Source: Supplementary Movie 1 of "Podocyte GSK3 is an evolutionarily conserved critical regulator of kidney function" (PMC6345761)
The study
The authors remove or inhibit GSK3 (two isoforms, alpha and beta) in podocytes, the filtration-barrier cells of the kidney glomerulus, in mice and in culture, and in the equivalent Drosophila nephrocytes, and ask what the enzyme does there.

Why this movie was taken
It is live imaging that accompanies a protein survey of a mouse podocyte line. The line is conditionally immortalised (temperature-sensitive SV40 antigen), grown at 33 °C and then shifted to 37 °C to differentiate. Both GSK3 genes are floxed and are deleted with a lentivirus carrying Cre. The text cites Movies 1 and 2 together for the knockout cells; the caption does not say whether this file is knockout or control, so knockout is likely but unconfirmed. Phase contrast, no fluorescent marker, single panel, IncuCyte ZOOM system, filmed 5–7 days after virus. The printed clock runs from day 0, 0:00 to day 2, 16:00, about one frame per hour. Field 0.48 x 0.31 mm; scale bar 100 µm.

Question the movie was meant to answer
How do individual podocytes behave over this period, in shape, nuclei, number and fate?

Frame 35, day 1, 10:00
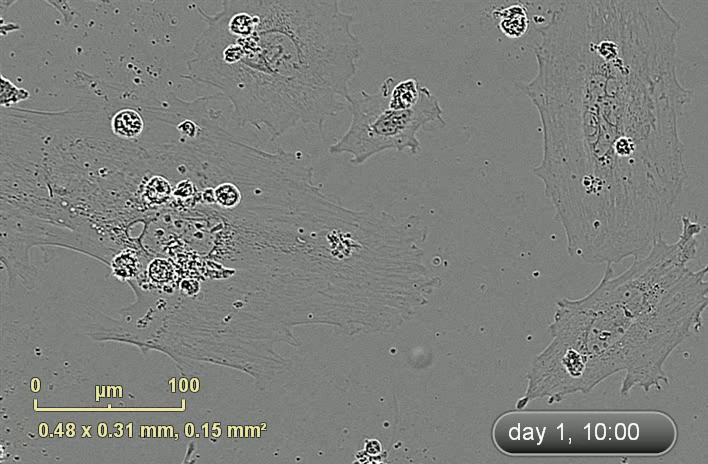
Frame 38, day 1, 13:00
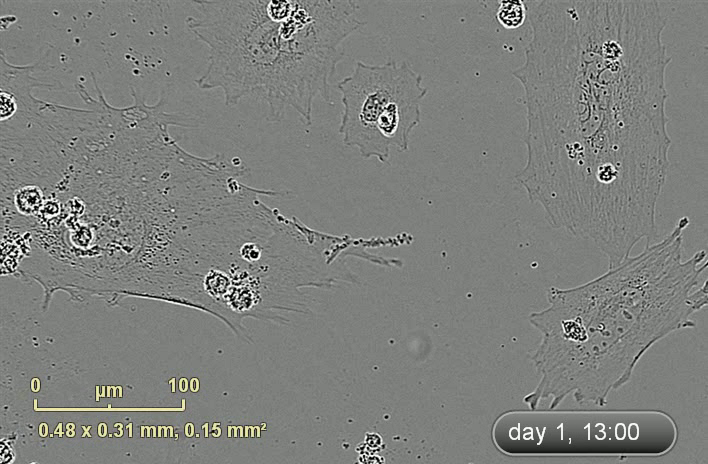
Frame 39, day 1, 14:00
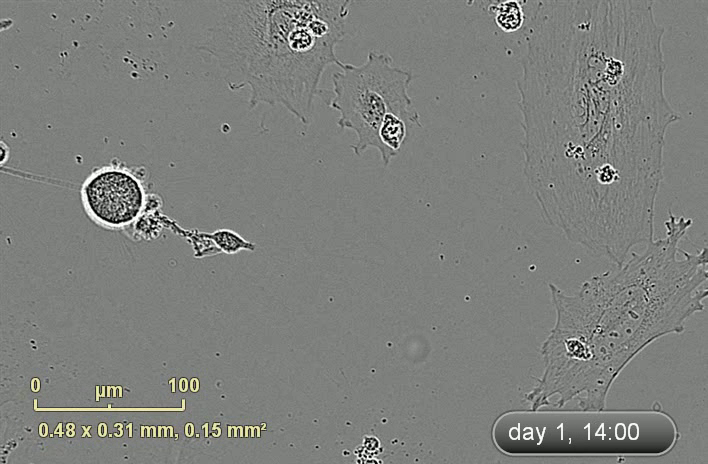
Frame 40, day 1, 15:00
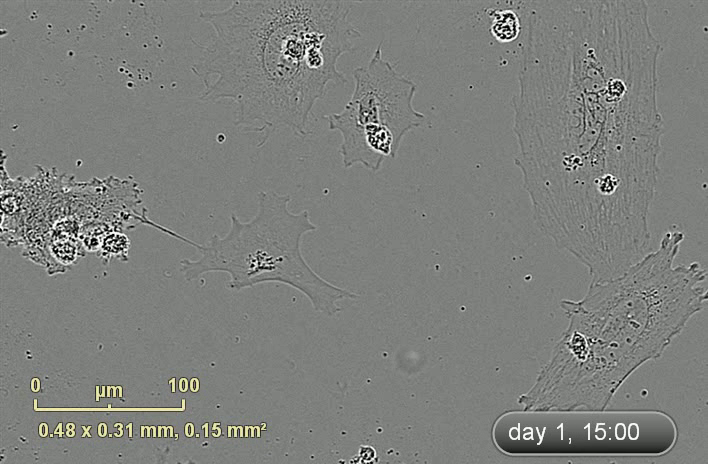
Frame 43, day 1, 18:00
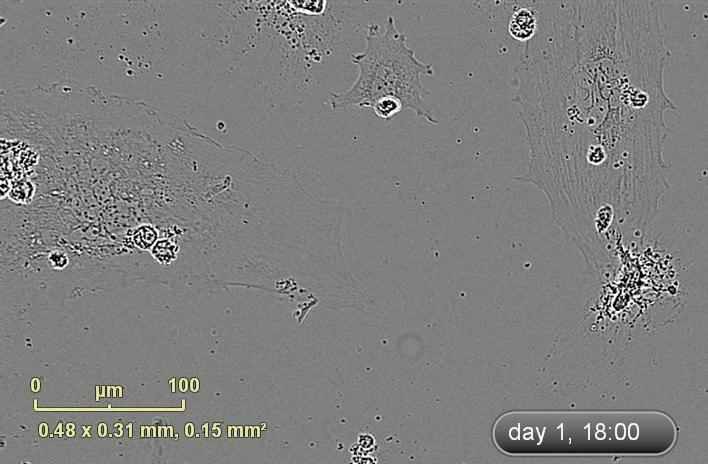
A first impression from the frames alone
A giant podocyte rounds fully and re-spreads within two hours without two visible daughters. Seen: the cell is a flat sheet at day 1, 13:00, a sphere about 40 µm across at 14:00, a granular sheet with protrusions all round at 15:00, and a giant flat cell again by 18:00. Known: cells entering mitosis round up on retraction fibres, and polyploid cells can leave mitosis without dividing. Inference: the cell attempted mitosis and slipped out or failed cytokinesis. The round phase appears in only one hourly frame, which is short for a long checkpoint arrest and would suit early exit. Part of the cell leaves the field at 15:00-16:00, so a hidden daughter is not excluded.

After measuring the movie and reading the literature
Giant podocyte fails division, emerges with fragmented nucleus
One very large kidney podocyte rounds into a ball for less than two hours and flattens again, apparently as a single cell, and its one big nucleus is replaced by a cluster of smaller compartments, as expected if it tried to divide and failed.

What could not be tested comes first. There is no DNA marker, frames are hourly, the cell is cut by the left edge for about four frames, and no control movie exists. Everything below concerns one cell in one movie.

The first reader's event is real. The largest podocyte is a flat sheet at day 1, 13:00, a single sphere about 37 µm across (44 µm with its halo) an hour later, and a granular sheet pushing out protrusions at 15:00. Its neighbours do not jump, so this is not a splice or focus error.

The stronger evidence is the nucleus. For the previous day and a half the cell showed one very large smooth nucleus with one or two small vesicles attached. From about 8 h after rounding there is instead a cluster of compartments rimmed with vesicles, clear again when the cell flattens on day 2. Dark nucleolus-like bodies number 8-13 in nine frames before and 16-25 in eight frames after, and are smaller; granules outside the nucleus did not increase. The total nuclear area is not halved. Against this, the counts overlap at the strictest grey level and when the outlines are shifted, and a coarser spot filter shows no rise or a fall. The visible compartments carry more weight than the count.

Nucleoli dissolve and re-form in mitosis, and scattered chromosomes re-form several nuclei, so I infer a failed mitosis at about 82%. The route is untested: slippage, a multipolar attempt and failed cytokinesis all fit. One hourly frame of rounding does not indicate early exit. A daughter lost to the left is not excluded, though none appears when the cell moves back in. The sheet on the right has no visible nucleus and becomes continuous with the cell within two hours, so it is not a daughter.

Movie 2 gave no traceable repeat, because of crowding. Nothing here ties the event to GSK3.

The source paper already cites this movie for podocytes that try to divide, fail cytokinesis and die, and Fig. 5d shows and counts multinucleate cells of this appearance. Figs. 4, 6 and 8 add signalling and survival, not single-cell behaviour. Failed podocyte division is also reported after growth hormone, and a review describes micronucleated podocytes that survive for a time. What remains is one single-cell sequence: quick failure in an already giant cell, then about a day of survival and movement. It is a useful illustration of a reported event.

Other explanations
1. Division with a daughter lost off the left edge (about 8%). For: left tether to a small round body at the edge in frame 39; cell cut by the edge in 40-43. Against: nuclear region not halved; no second large cell appears when the cell moves back in by 45-47. Not excluded, especially a small daughter of a multipolar division.
2. Non-mitotic contraction with later folding of the nucleus (about 7%). For: stressed cells here often contract; the late nucleus is strongly squeezed in frames 50-56. Against: smooth full sphere; compartments and more dark bodies also when the cell is flat in 58-62.
3. Fusion bringing in nuclei (under 3%). Against: no nucleated partner seen; area about unchanged.
4. Right-hand sheet as a daughter (included in rival 1, under 2%). Against: no nucleus seen, continuous with the cell within 2 h.
5. Splice, focus jump or a different cell (under 2%). Against: stable neighbours and the cluster of dead cells riding on it before and after.

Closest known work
Nearest: PMC6345761 (source, opened, passages and four figures): same line, same claim of failed cytokinesis and multinucleation. What is left is one single-cell sequence with timing and survival.
PMC8016968 (opened, passages): growth hormone or TGF-beta makes podocytes re-enter the cycle and stay binucleate; live imaging suggested incomplete cytokinesis and apoptosis. Differs in stimulus, 2 h imaging and binucleate outcome.
PMC3624791 (opened, passages): review saying podocytes can leave mitosis with several nuclei or micronuclei, stay viable, and die later. Predicts this outcome.
PMC10721156 (opened, passages): profilin1 loss gives multinucleated podocytes; no live sequence in the passages read.
PMC3002381 (opened, passages): GSK3 inhibition misaligns chromosomes and delays mitotic exit in HeLa; no long delay seen here.
PMC2669054 (opened, passages): live imaging of tumour cells that round, fail to divide and become multinucleate. Same sequence, different cell.
PMC13672370 (opened, passages): slippage, not cytokinesis failure, gives misshapen nuclei in RPE-1; interpretive only.
PMC12006314, PMC5706520, PMC11234211 (not opened, search listing only): podocyte cell-cycle disorders and mitotic catastrophe.

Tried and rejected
Round-cell detector over both movies: finds the giant sphere but misses visible smaller ones, so its lack of spheres above 20 µm in Movie 2 is not evidence of absence. Laplacian spot counts depend on scale: at sigma 1.5 they rise 2-4 fold after re-spreading, at sigma 2 with the higher threshold they do not change (4-8 before, 4-7 after), at sigma 2.5 they fall. Size-filtered blob counts separate at grey level 70, not at 50; ellipse-shifted ranges overlap. A check counts on the same frames differ slightly (7, 10, 11, 8; 21, 18, 21) because the size filter handled edges differently. Phase-correlation drift was dominated by moving cells and not used. A smaller cell that rounds in frame 24 becomes two lobes in 25, but only one body is traceable later, so it is not a division control. The pair in frames 14-16 is a likely, not certain, division.

